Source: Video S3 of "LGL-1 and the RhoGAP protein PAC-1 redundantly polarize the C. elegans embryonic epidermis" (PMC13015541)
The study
The authors ask what the polarity protein LGL-1 and the RhoGAP protein PAC-1 do in the epidermis of C. elegans embryos, by removing them and imaging cell junctions and polarity proteins in living embryos.

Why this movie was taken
It is part of the description of apical junctions in embryos without both proteins. The embryo carries an lgl-1 deletion, lgl-1(mib201), and pac-1 was knocked down by RNAi. The greyscale signal is fluorescently tagged DLG-1, a protein of the DLG-1/AJM-1 apical junction complex (probably DLG-1::mCherry; the tag is not stated for this movie). Two apical junction regions of one embryo are shown side by side: left, labelled "DLG-1 unaffected"; right, labelled "DLG-1 gap", where the junctional band is interrupted at the start. No control embryo is shown. The printed clock (mm:ss) runs from 00:00 to 01:24. Scale bar 2 µm. Microscope and frame interval are not stated for this movie.

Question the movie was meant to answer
Does the distribution of DLG-1 along the junctions change over this time in each of the two regions, and if so, how?

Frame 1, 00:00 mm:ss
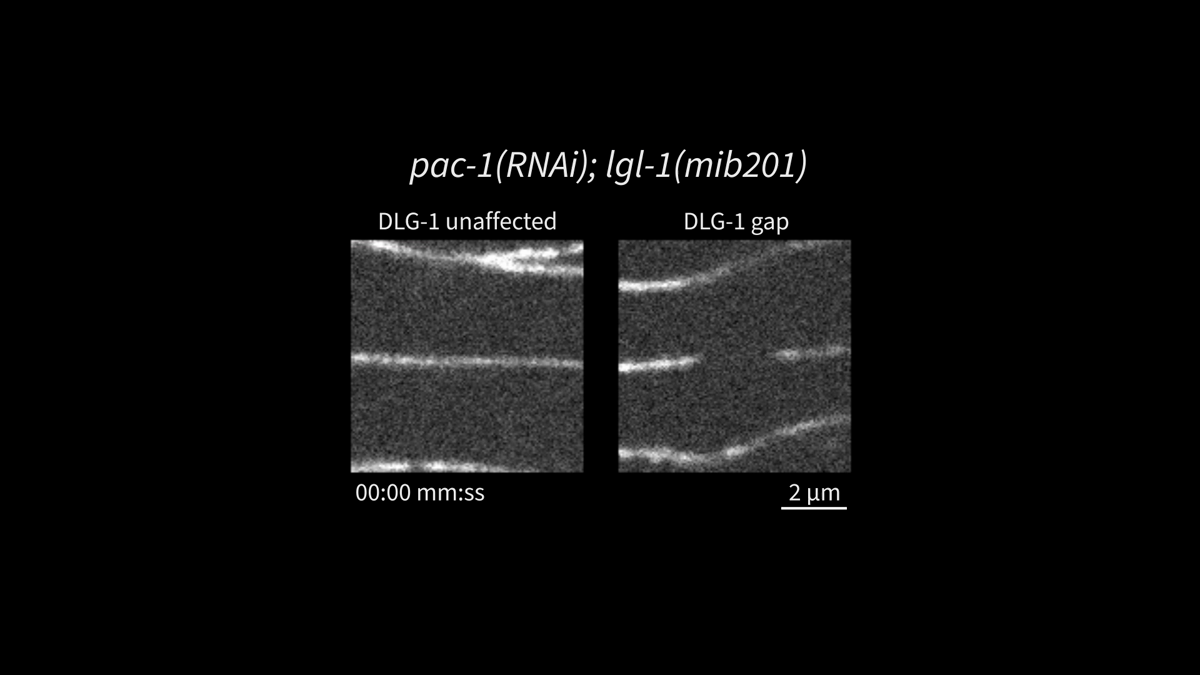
The epidermal cells of this embryo are joined by belts of apical junction, and tagged DLG-1 marks the part of the belt it builds with AJM-1. In other work on *C. elegans*, this complex lies just basal to the cadherin-catenin adhesions, and together they hold the sheet together as the embryo elongates. Their position depends on polarity: PAR-6 and PKC-3, with active CDC-42, define the apical side, LGL-1 opposes them basolaterally, and PAC-1 inactivates CDC-42 at cell contacts. Removing both probably lets apical activity spread into junctional territory. The movie asks whether the resulting DLG-1 pattern is stable over about a minute and a half.

At the start, the same embryo holds both states. In the unaffected region, DLG-1 runs unbroken along the central cell border, slightly grainy, and a nearby junction forks where cell borders meet. In the gap region, the central border lacks detectable DLG-1 for roughly 2.4 µm, with a stronger segment on one side and a weaker one on the other, while the neighbouring junctions remain continuous. The defect is therefore local. The membranes and cadherin are unlabelled, so cells may still adhere across the gap, and one frame cannot show whether DLG-1 was lost there or never assembled.

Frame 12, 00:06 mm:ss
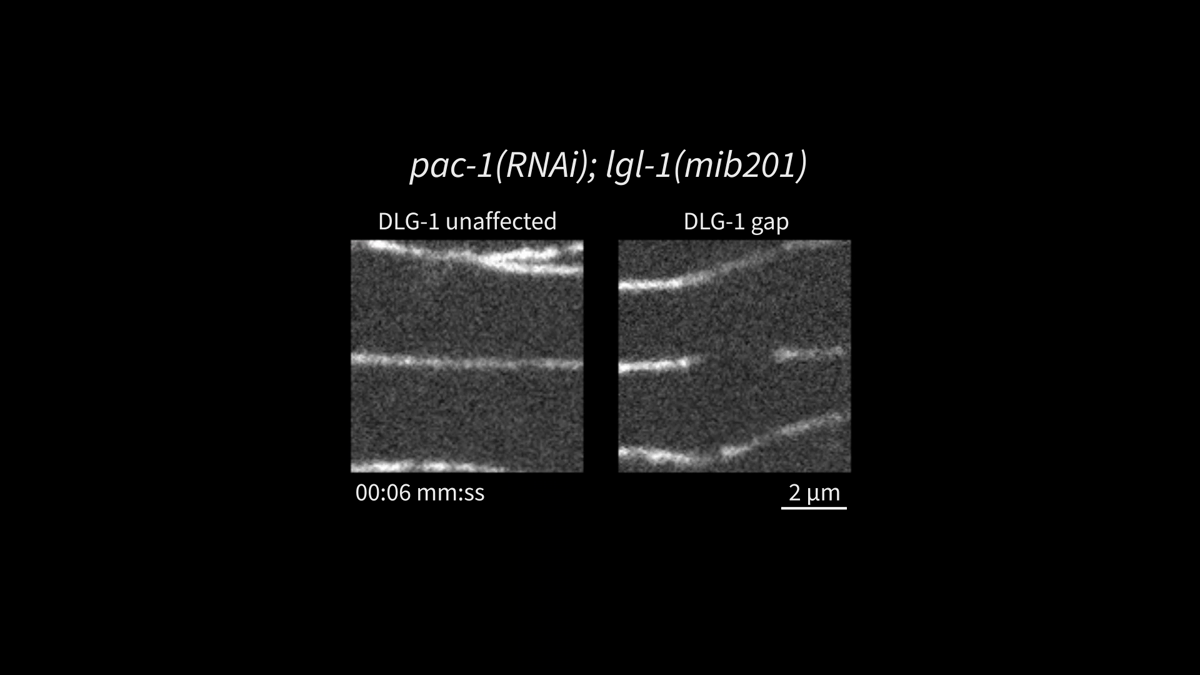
The junctions hold their pattern over these six seconds: the DLG-1 gap neither closes nor clearly widens, and the unaffected border stays unbroken. The two broken ends keep their positions and their unequal strength, and the slight dimming at the tip of the stronger one is within frame-to-frame flicker, as is the shifting graininess along the intact border.

DLG-1 that diffused freely along the membrane, at rates typical of membrane proteins, could spread about a micrometre in this time and blur those ends. It is therefore probably held in the scaffold it builds with AJM-1, or kept out of the gap, for instance by misplaced apical activity. Steady exchange of molecules could give the same picture, and only photobleaching would tell them apart.

One neighbouring junction in the gap region is thin at its bend, so "continuous" was slightly too strong there. This may be a weak spot in the belt or membrane dipping out of focus.

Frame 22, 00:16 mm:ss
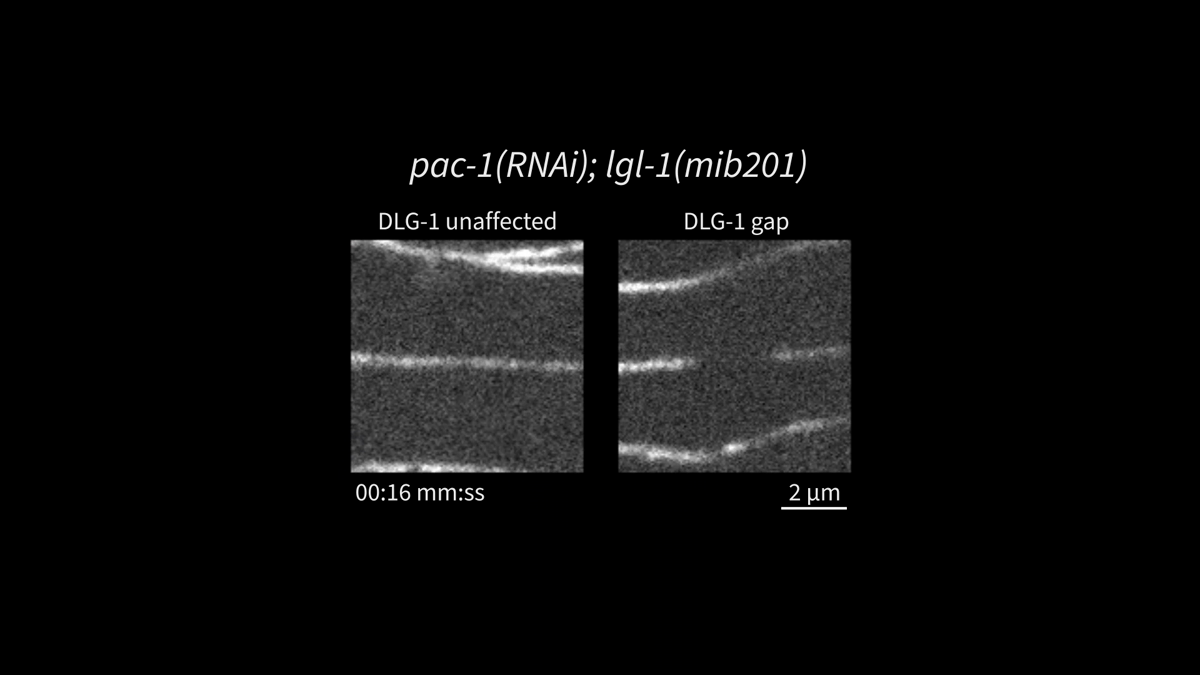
The stronger end of the broken border begins to lose ground. Between 00:06 and 00:16 its DLG-1 edge draws back by about 0.15 µm and its tip dims by more than a third, while the weaker end holds its place, so the gap reads about 2.5 µm against 2.4 µm before. Part of this is gradual, but the sharpest drop falls within one second at 00:16. The faint stretch of the opposite neighbouring junction loses about a quarter of its signal in that same second, and a diffuse patch beside the upper junction of the unaffected region brightens. A change shared by both regions suggests a slight focus shift, so true DLG-1 loss is not yet shown. DLG-1 does not spread into the gap, which still favours an anchored or excluded pool over a freely diffusing one. The unaffected border stays unbroken.

Just beyond the thin bend of the other neighbouring junction, a DLG-1 spot present from the start tightens and brightens by about a fifth from roughly 00:10. DLG-1 may be clustering there, since its L27 domain supports multimerization and binding to AJM-1 (PMC8722394), or the junction may be tilting into focus. The bend itself stays thin but does not open.

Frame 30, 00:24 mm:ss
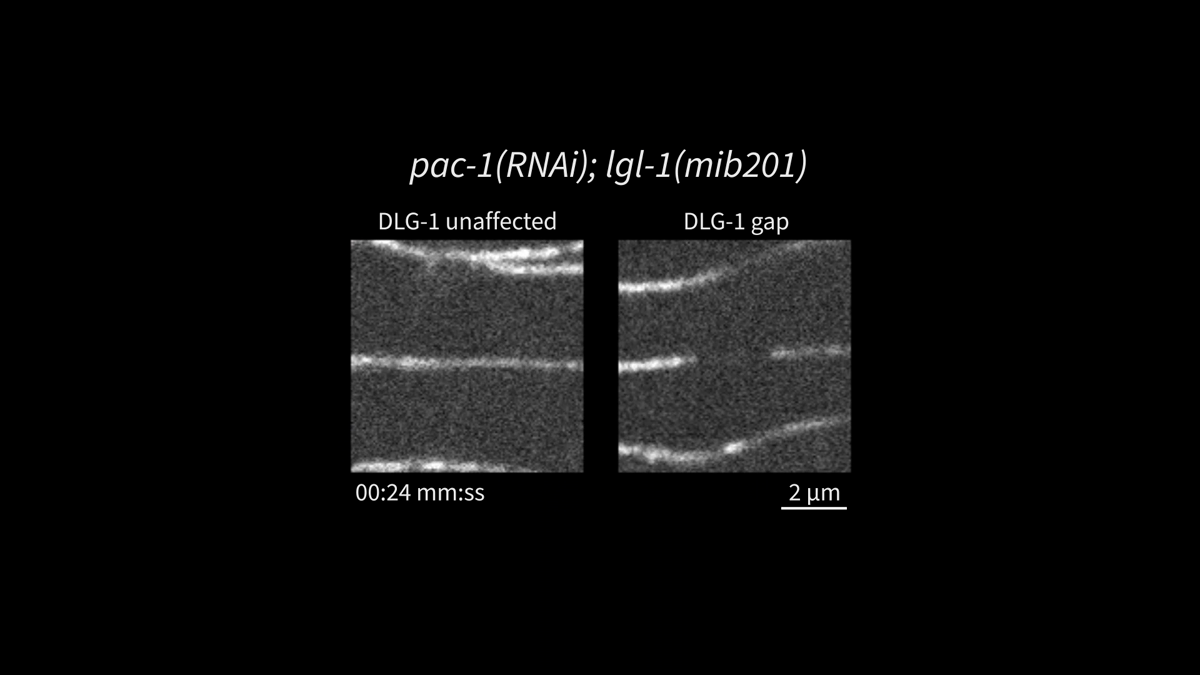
The DLG-1 gap persists and now reads about 2.55 µm, some 0.15 µm wider than at the start. The difference comes from the stronger end, whose edge lies about 0.25 µm behind its first position, though it has moved only about 0.1 µm since 00:16. The weaker end is, if anything, brighter at its tip and has not drawn back. The junction is therefore not refilling, and any unravelling is limited to one end.

The unaffected border remains continuous and adds a clue. One slightly denser stretch of DLG-1 stays at the same spot from about 00:17 onward, so not all of its graininess shifts, as I had suggested. The compact spot beyond the neighbouring bend in the gap region also persists. Both fit DLG-1 held in local scaffold clusters, probably with AJM-1, although individual molecules could still exchange within a lasting cluster.

Beside the gap, the opposite neighbouring junction stays strong at one end, while its faint stretch keeps the lower level it reached at 00:16. That could be uneven DLG-1 or the junction tilting through focus, and I would not call it a new break. If it is a tilt, the same tilt may account for part of the stronger end's setback.

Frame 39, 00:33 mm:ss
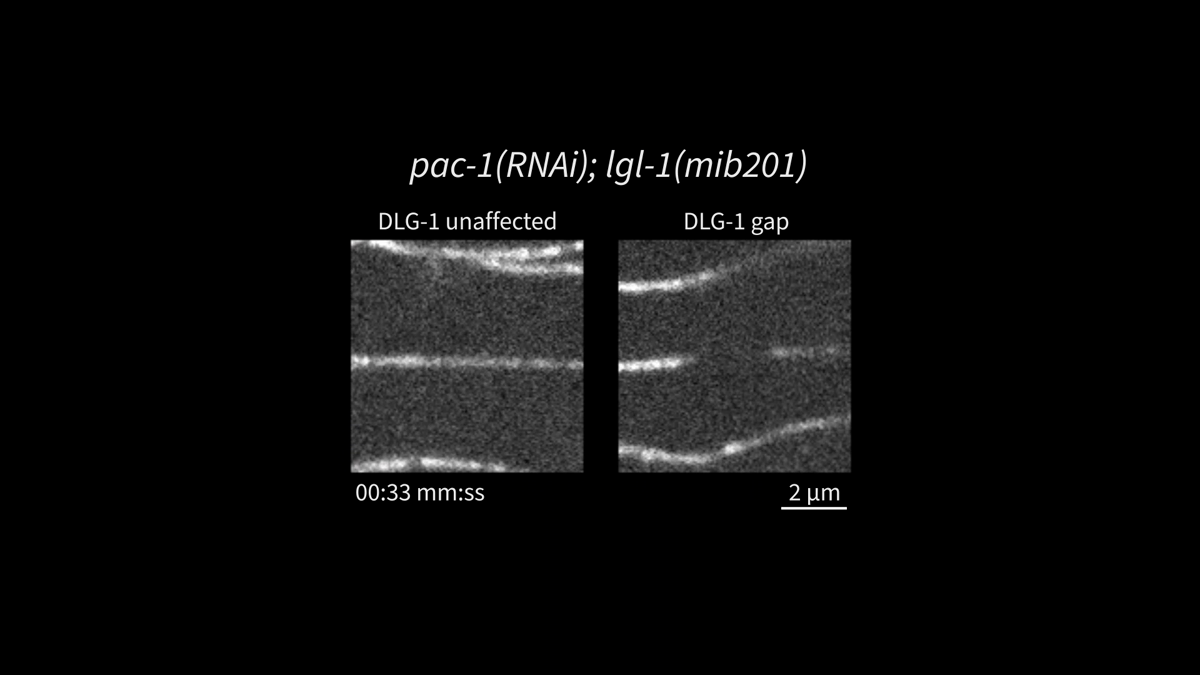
The broken border neither repairs nor extends its DLG-1 gap over these nine seconds. At 00:33 the gap still reads about 2.55 µm. The stronger end keeps its place and the weaker end, if anything, lies about 0.1 µm farther into the gap than at the start. The small widening seen by 00:24 has therefore not run on, which fits DLG-1 held in scaffold or kept out of the gap, or an earlier change that was partly focus.

The body of the weaker segment dims somewhat by 00:33 while its tip stays bright. The faint stretch of the opposite neighbouring junction holds its lower level without dimming further, so the two are not fading together. The dimming alone is not good evidence of DLG-1 loss.

The unaffected border stays joined and keeps its denser DLG-1 stretch. Narrow, shallow dips recur at similar places from about 00:29, probably sparser spots between clusters, but none becomes a gap. A spur off the junction above it, faint in the opening seconds and clearer since about 00:16, also persists. It may be DLG-1 outside the main belt or a membrane fold, which a membrane marker could distinguish.

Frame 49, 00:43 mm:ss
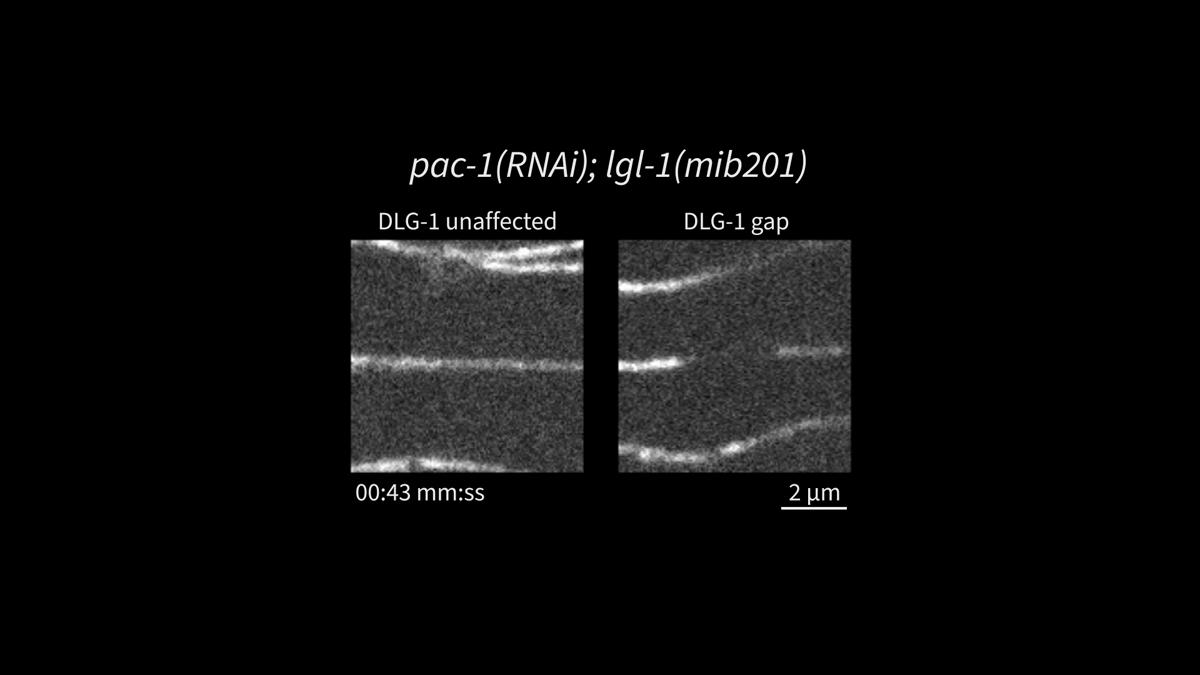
The broken border now widens its DLG-1 gap, to about 2.8 µm at 00:43 from 2.55 µm at 00:33. The weaker end draws back by about 0.2 µm and the stronger end by about 0.1 µm, each larger than the scatter between neighbouring frames when several are taken together. Fading does not explain the weaker end's setback, because the segment behind it brightens by about a third over the same seconds. Focus is a poorer explanation than at 00:16, since the faint stretch of the opposite neighbouring junction and the unaffected border show no matching jump, although a local tilt of this border is not excluded. DLG-1 may be leaving the tip, or the segment may be shifting bodily away from the gap.

The neighbouring junction with the bend also rearranges. A bright DLG-1 site on the stronger end's side has slid about 0.3 µm away from the compact spot since about 00:20, while the spot stays put. Junction material is therefore probably moving or stretching locally, which could help pull the broken ends apart.

The unaffected border stays continuous, keeping its denser stretch while the shallow dips vary. The spur above it also persists as a diffuse patch, so it is not momentary noise, but its nature remains unknown.

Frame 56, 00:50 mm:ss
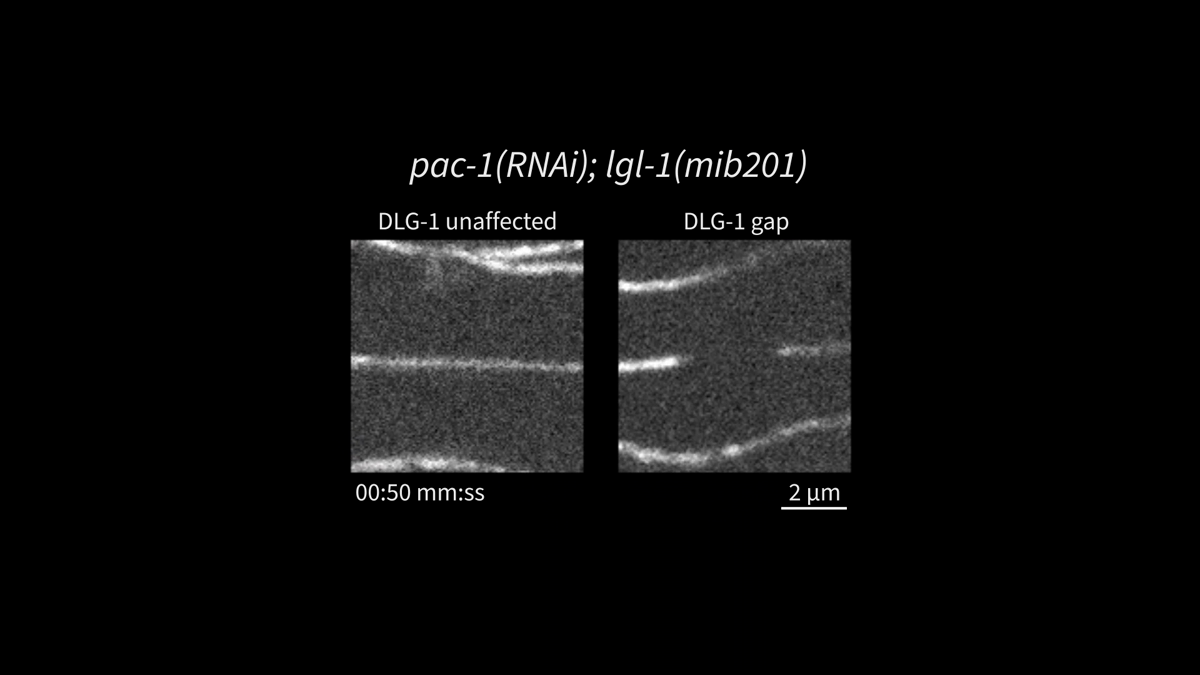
The broken border keeps the wider DLG-1 gap it reached at 00:43, reading about 2.8 to 2.95 µm. The weaker end holds its new, set-back position and the stronger end lies within about 0.05 µm of where it was. The setback has therefore lasted, so it is unlikely to be mere uncertainty in placing a faint edge. The weaker segment is as bright as at the start apart from its tip, so its edge is not hidden by fading. The bright site on the bend-side neighbouring junction creeps a little farther from the compact spot, so that junction is still shifting.

The unaffected border stays continuous. A narrow dip persists at one spot through about 00:48 to 00:49 but is gone at 00:50, so sparse sites there do not develop into breaks. The denser stretch stands out less at 00:50; this single frame does not show that a cluster dispersed, but it makes that stretch weaker evidence for a fixed scaffold. DLG-1 still does not re-enter the gap, so retention in the scaffold or exclusion from the gap fits what remains, while the edges themselves can evidently move by a few tenths of a micrometre.

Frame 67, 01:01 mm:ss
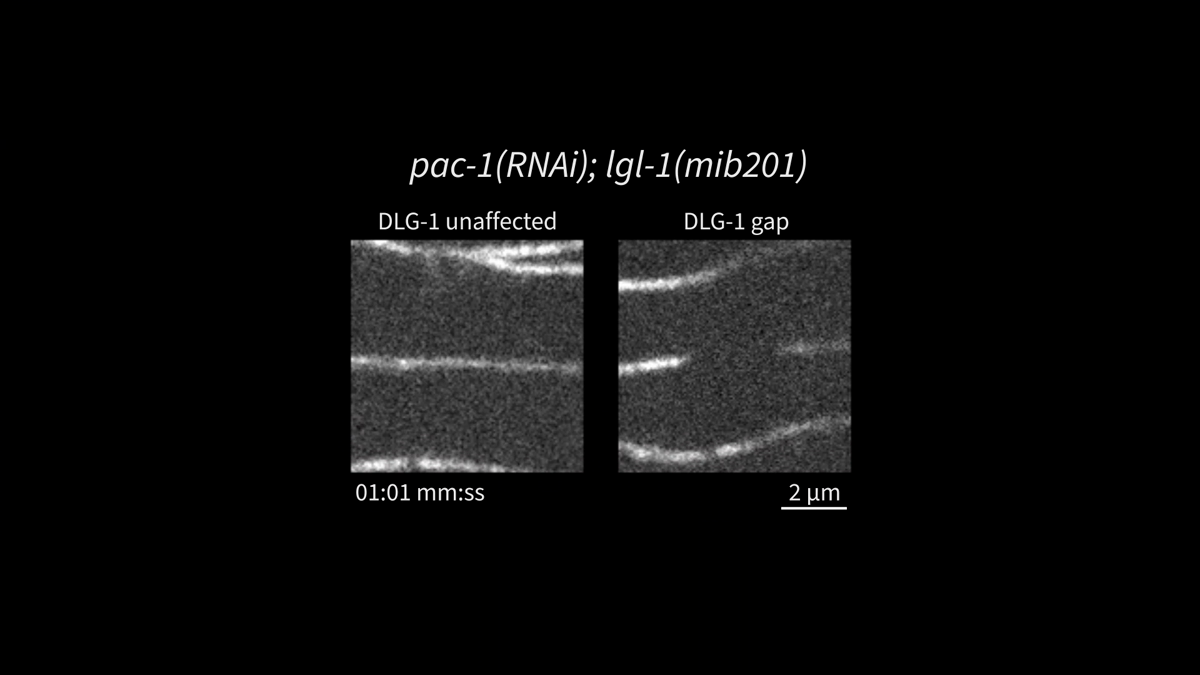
The weaker end of the broken border gives up more ground. Between about 00:51 and 00:55 the DLG-1 at its former tip falls by about two thirds, the edge settles about 0.1 µm farther back, and the gap reads about 2.9 to 3.0 µm through 01:01. The rest of that segment dims much less, and neither the unaffected border nor the opposite neighbouring junction shows a matching drop, so this is local to the end. The faint graininess of the weaker segment lies farther from the gap than before, which suggests that the segment has been carried away from the gap rather than only losing molecules from its tip. The stronger end holds.

Along the unaffected border, DLG-1 stays continuous, and a dense spot stands out from about 00:52, staying within about 0.2 µm through 01:01. If this is the earlier denser stretch, its fading at 00:50 was flicker rather than dispersal, and the case for a locally anchored scaffold cluster recovers. Molecules could still exchange within it.

In the gap region, the neighbouring junction's thin bend keeps roughly 40 % of the DLG-1 signal of the junction beside it, flickering but well above background. This weak site has lasted without opening.

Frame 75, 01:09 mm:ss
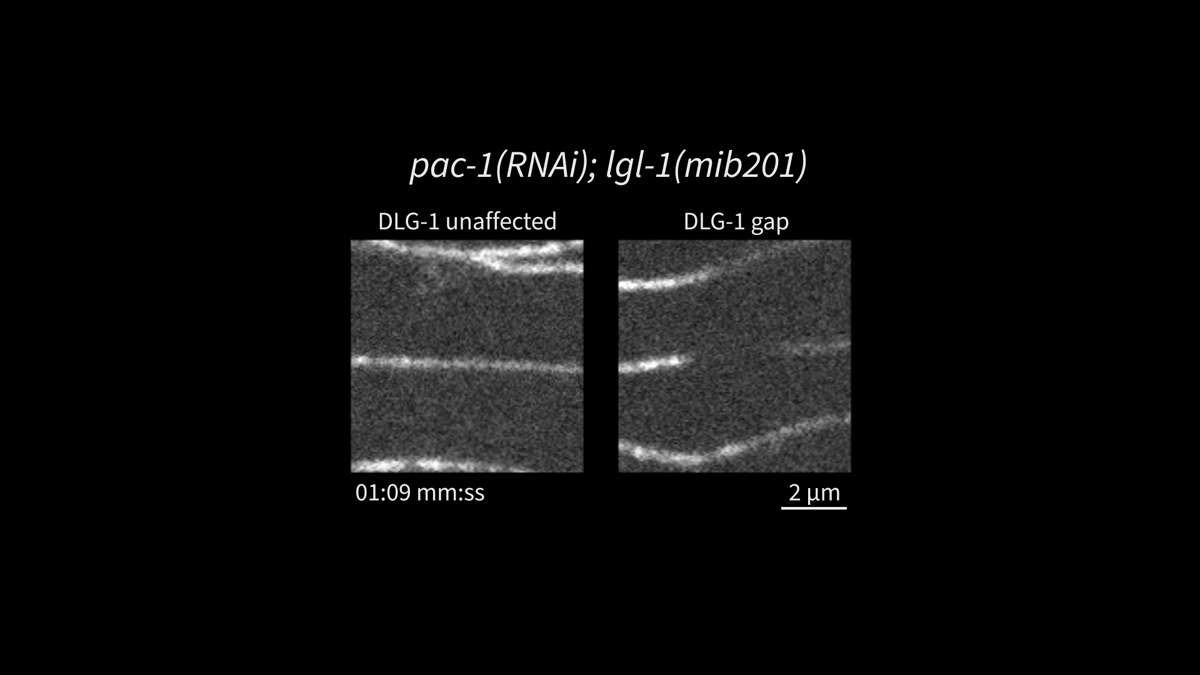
The broken border keeps its widened DLG-1 gap through 01:09, at about 2.9 µm. Both ends stay in place over these eight seconds and the weaker segment remains faint, so the junction shows neither repair nor further loss.

The neighbouring junction's thin bend flickers as it has throughout, a little lower around 01:03 to 01:06 and a little higher at 01:07 to 01:09, and it never opens. The compact spot beside it is less distinct at 01:09. A small tilt or focus change could do this, and one frame cannot establish that the cluster dispersed. DLG-1 at this site varies around a lasting, low level, whereas in the main gap it is barely detectable in any frame. The main gap is therefore more than an extreme of the same flicker.

The unaffected border remains unbroken, and its denser stretch recurs at the same place with varying sharpness, still consistent with a locally held scaffold.

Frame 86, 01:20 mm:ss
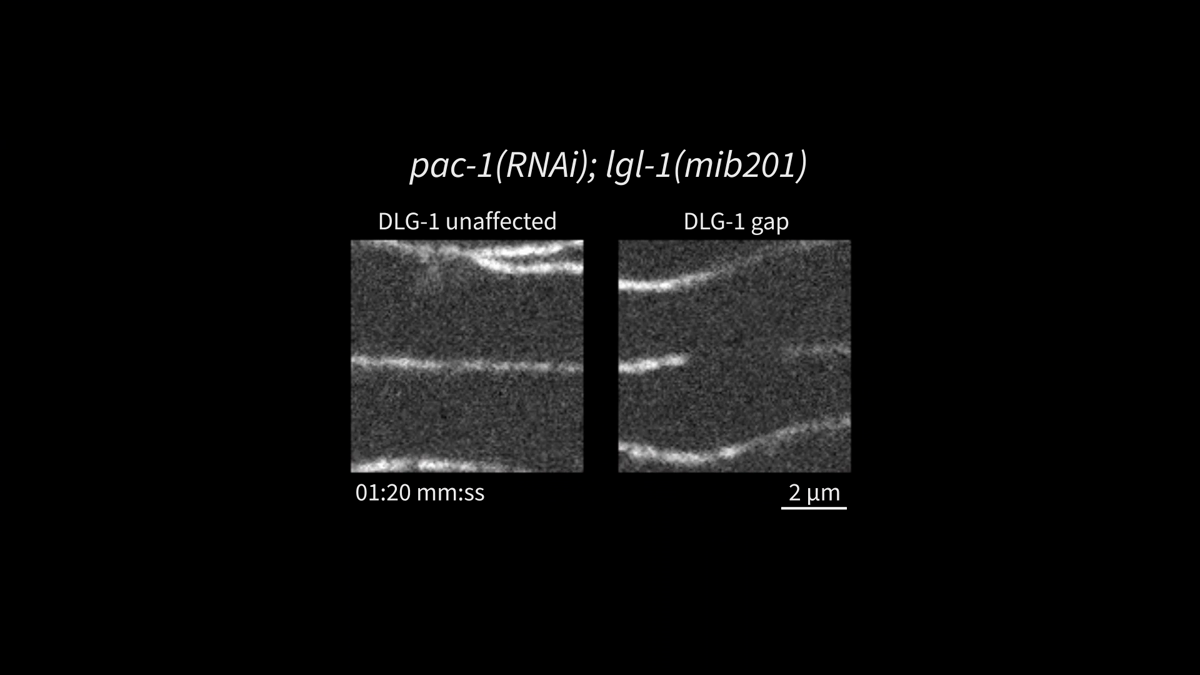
The broken border still neither refills nor unravels further. At 01:20 its DLG-1 gap reads about 2.95 µm, as it has since the weaker end drew back before 00:55, and both edges stay within about 0.1 µm over this interval. The gap is nonetheless about half a micrometre wider than at the start, with both ends set back by roughly 0.25 to 0.3 µm. The change came in limited steps, not as steady unzipping.

The compact spot beside the neighbouring bend is distinct again from 01:11 through 01:20, so its blurring at 01:09 was probably flicker rather than redistribution. DLG-1 there is more likely held in a lasting scaffold cluster, although its molecules could still exchange. The bright site on that same junction, by contrast, now lies about half a micrometre farther from the spot than at 00:20, so some DLG-1 sites are fixed while others travel.

The unaffected border keeps its denser stretch, and a shallow dip recurs just beyond it without opening. Above, the diffuse spur is clearer by 01:16 to 01:20 while the junction beside it looks patchier. This could be DLG-1 lying off the main belt, or the junction tilting through focus; the movie cannot separate them.

